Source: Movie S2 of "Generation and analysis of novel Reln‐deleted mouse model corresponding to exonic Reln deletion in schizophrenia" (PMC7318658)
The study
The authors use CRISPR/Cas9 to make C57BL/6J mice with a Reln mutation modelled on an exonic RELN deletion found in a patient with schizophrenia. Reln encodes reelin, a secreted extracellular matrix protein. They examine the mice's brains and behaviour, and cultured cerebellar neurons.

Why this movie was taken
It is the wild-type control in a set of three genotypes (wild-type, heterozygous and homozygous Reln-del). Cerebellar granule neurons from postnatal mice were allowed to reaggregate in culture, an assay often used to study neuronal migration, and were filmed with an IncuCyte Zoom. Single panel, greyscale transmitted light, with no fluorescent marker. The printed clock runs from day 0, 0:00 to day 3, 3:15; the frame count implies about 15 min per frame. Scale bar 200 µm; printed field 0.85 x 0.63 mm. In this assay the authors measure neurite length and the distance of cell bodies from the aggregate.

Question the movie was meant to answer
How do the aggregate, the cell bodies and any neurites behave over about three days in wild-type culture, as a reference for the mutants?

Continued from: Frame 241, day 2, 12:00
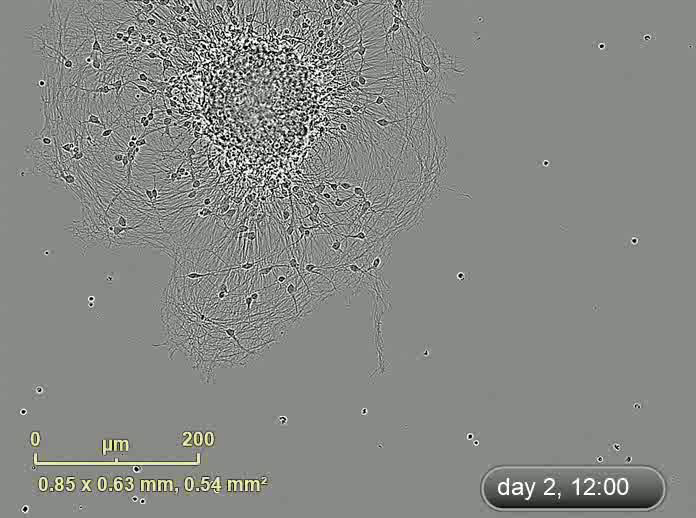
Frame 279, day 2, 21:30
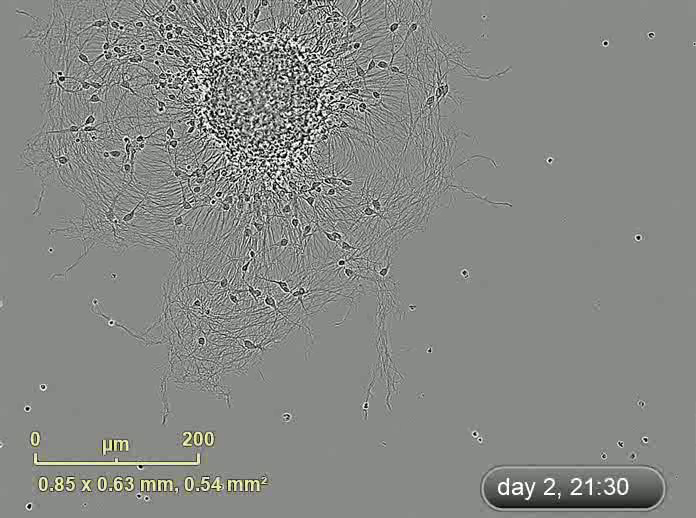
The wild-type neurons now extend long single processes or small bundles beyond the halo, while most somata stay behind. The earlier thin process gains about 50 µm and splits into two tips. A new one leaves the lower fan's corner for a similar distance, and others reach out from both flanks. Escaped growth cones probably gain traction on bare substrate while microtubules extend behind them. One soma sits near the thin process's root, but none enters it.

On the looped-chain side, a process that was only starting from the fan's margin at 12:00 reaches a pair of landed cells by about 15:15–15:30, growing some 90 µm in that time. Between 20:30 and 21:30 one of these cells shifts about 25–30 µm along it toward the fan, most of it in a single jump before 21:00, while its partner hardly moves. It stays round, so towing by neurite tension is probable.

Within the fan, the transverse file breaks up by 13:30, and elongated somata form another oblique file by 20:00, so such alignments are temporary. The deepest soma advances about 20 µm by 14:15, then nearly stops. On the opposite flank, about three somata gather along the margin, roughly 150 µm from the core.

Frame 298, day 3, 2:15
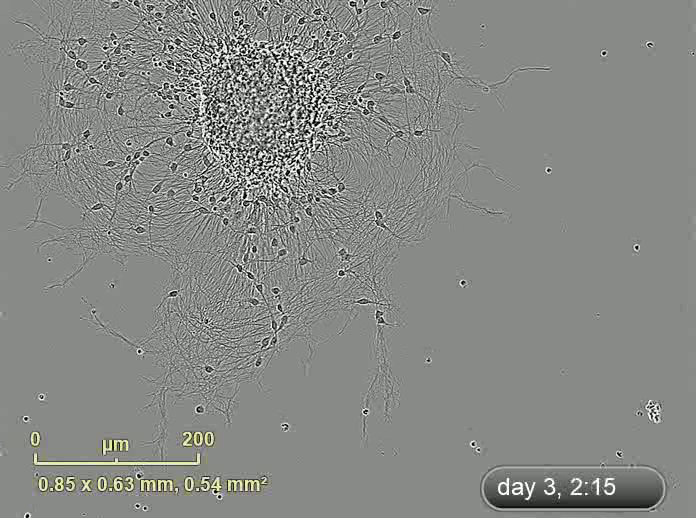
The wild-type neurons now bring cell bodies onto tracks that lone growth cones had pioneered. The soma at the thin process's root starts outward along it from about 23:00, a second joins it at the root by day 3, 0:00, and by 2:15 both lie roughly 40 µm farther out than the first did at 21:30. From about 23:00 another follows a neurite bundle sideways out of the fan toward them, near 20 µm/h. This fits the pioneer-then-follower pattern: nuclei advance once neurites have consolidated a path.

Within the fan, loosely transverse somata re-form as a file running outward, clearest after 1:30, and one elongated soma travels about 70 µm to the fan's tip, fastest after 0:00. There it rounds up from about 2:00. On the opposite flank, the grouped somata part, one moving along the margin.

Growth cones keep extending: a flank process and the fan-corner process gain roughly 50 and 35 µm, the thin process less.

The landed cell advances another 40 µm or so in steps and stops near the fan's margin at about 1:15, while its partner stays put. It remains round with no leading process resolved, which makes towing likelier than its own migration.

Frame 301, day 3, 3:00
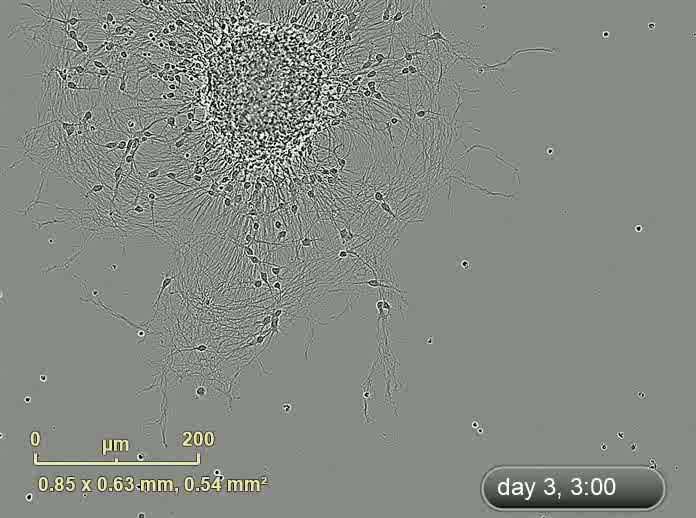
The wild-type neurons continue the same saltatory migration, now mainly closing gaps between somata instead of extending their range. After drift correction, two trailing somata of the outward file in the lower fan advance some 10–20 µm and bunch behind cells that barely move, so the file becomes a tight clump. This supports the queueing seen earlier, though contact between cells and out-of-phase pauses remain alternative causes. The soma that ran to the fan's tip stays there, round and almost motionless, so its outward run has ended; it may have lost traction where the neurites end. A soma behind it slides about 10 µm sideways instead, led by a process pointing that way.

On the fan's side margin, a soma that is rounded at 2:45 becomes a spindle with a long process by 3:00, having moved about 12 µm since 2:15. It has probably engaged a leading process, with cytoskeletal pulling on the nucleus. At the thin process's root, the two somata now lie side by side while the follower gains about 10 µm.

Outgrowth is uneven: one tip of the thin process gains roughly 20 µm, the other little. The landed cell stays where it stopped beside its attached process.

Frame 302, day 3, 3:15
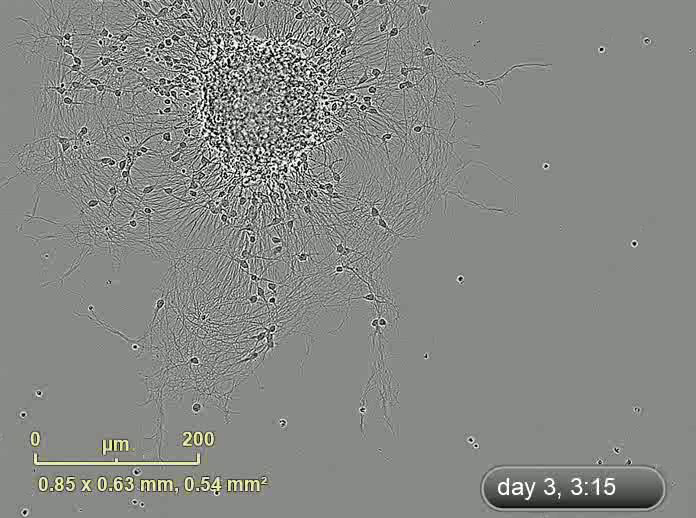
The wild-type neurons end the recording still motile, with only a few somata advancing while most pause, as saltatory migration predicts. After drift correction, the spindle-shaped soma on the lower fan's side margin moves about 8 µm outward into the process it formed by 3:00. This supports the idea that traction along a leading process precedes nuclear advance, probably driven by actomyosin and microtubule motors. The round soma at the fan's tip stays put and the one behind it slides only 2–3 µm further sideways, while the bunched file, the follower and the pair at the thin process's root barely shift. That process's two tips also hold position, so growth cones pause as well.

As a reference for the mutants, three days of culture turned a compact clump into a core within a broad neurite network: neurites led, somata followed, and paths bent sideways or reversed. The wild-type movie alone cannot show which steps need reelin, and final distance alone would underestimate motility.

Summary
Granule neurons first hold together by adhesion, then extend neurites, and then move their somata along them. For the first few hours the two-lobed clump tightens, probably through cadherin-type adhesion and cortical tension. Processes appear by about day 0, 4:00 and ring most of the edge by 15:15. The first soma leaves early: from about 5:15 to 8:15 it moves nearly 50 µm out along a neurite bundle, with others behind. From about 20:00 spindle and teardrop somata multiply behind the neurite tips, and through day 1 the core shrinks and rounds as cells leave. Most early migration stays near the core. From day 1, 18:15 somata enter the lower fan in waves, from its base and from the flank. Cells move in bursts, near 20 µm/h over longer stretches and above 40 µm/h in the fastest runs. Paths bend sideways and sometimes reverse. During day 2 single processes or small bundles escape beyond the halo, and by day 3, 2:15 two somata have moved onto one. Actomyosin and microtubule motors probably drive this, but they are not visualised.

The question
The movie answers the question partly, but shows the wild-type sequence clearly. The aggregate compacts (day 0, 0:00–8:30), neurites radiate (4:00 to day 1, 0:45), and somata disperse through the network (mainly day 1, 10:15 to day 3, 3:15). At the end, neurite tips reach roughly 280–340 µm from the core and most somata lie nearer, with a few beyond 200 µm. Frame-by-frame tracking at day 0, 5:15–8:15, day 1, 19:45–21:30 and through day 2 supports true migration. The limits are a single aggregate, a halo cut off by the field edge, few traced departures, landed cells that can mimic emigrants, and no cell-type marker. Reelin's role needs replicates and size-matched aggregates, since the companion mutant movies start from aggregates of other shapes and sizes, the homozygous ones much smaller.

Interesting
1. Somata travel sideways and even reverse. Sideways runs include about 45 µm in an hour (day 1, 19:45–20:45) and nearly 100 µm (day 2, 0:15–2:30); reversals occur at day 2, 4:45–5:45 and 9:30–11:15. Neurite layout may steer them more than distance from the core, so final distance would underestimate motility. Confidence is high for both. Test: track labelled nuclei and compare path length with net displacement across genotypes, or on aligned substrates.

2. A lone process is out by day 2, 2:30 and thickens by 9:30. Somata visit its root at 4:15 and 12:00 without following it, and two move out along it only from about 23:00 to day 3, 2:15. Pioneers may lay tracks that need consolidating before nuclei follow. Confidence is moderate, from one clear example. Test: sparse labelling, then laser-cutting pioneers before somata arrive.

3. Neurites seem to pull on landed bodies: one is carried back into the fan (day 0, 20:00–21:00), one is drawn nearly 20 µm to a soma (day 2, 10:15–10:30), and one of a pair moves about 75 µm while its partner stays (day 2, 20:30 to day 3, 1:15). Tension or retrograde flow could tow them; the last could also migrate itself. Confidence is moderate for towing. Test: cut the attached process, or substitute inert beads.

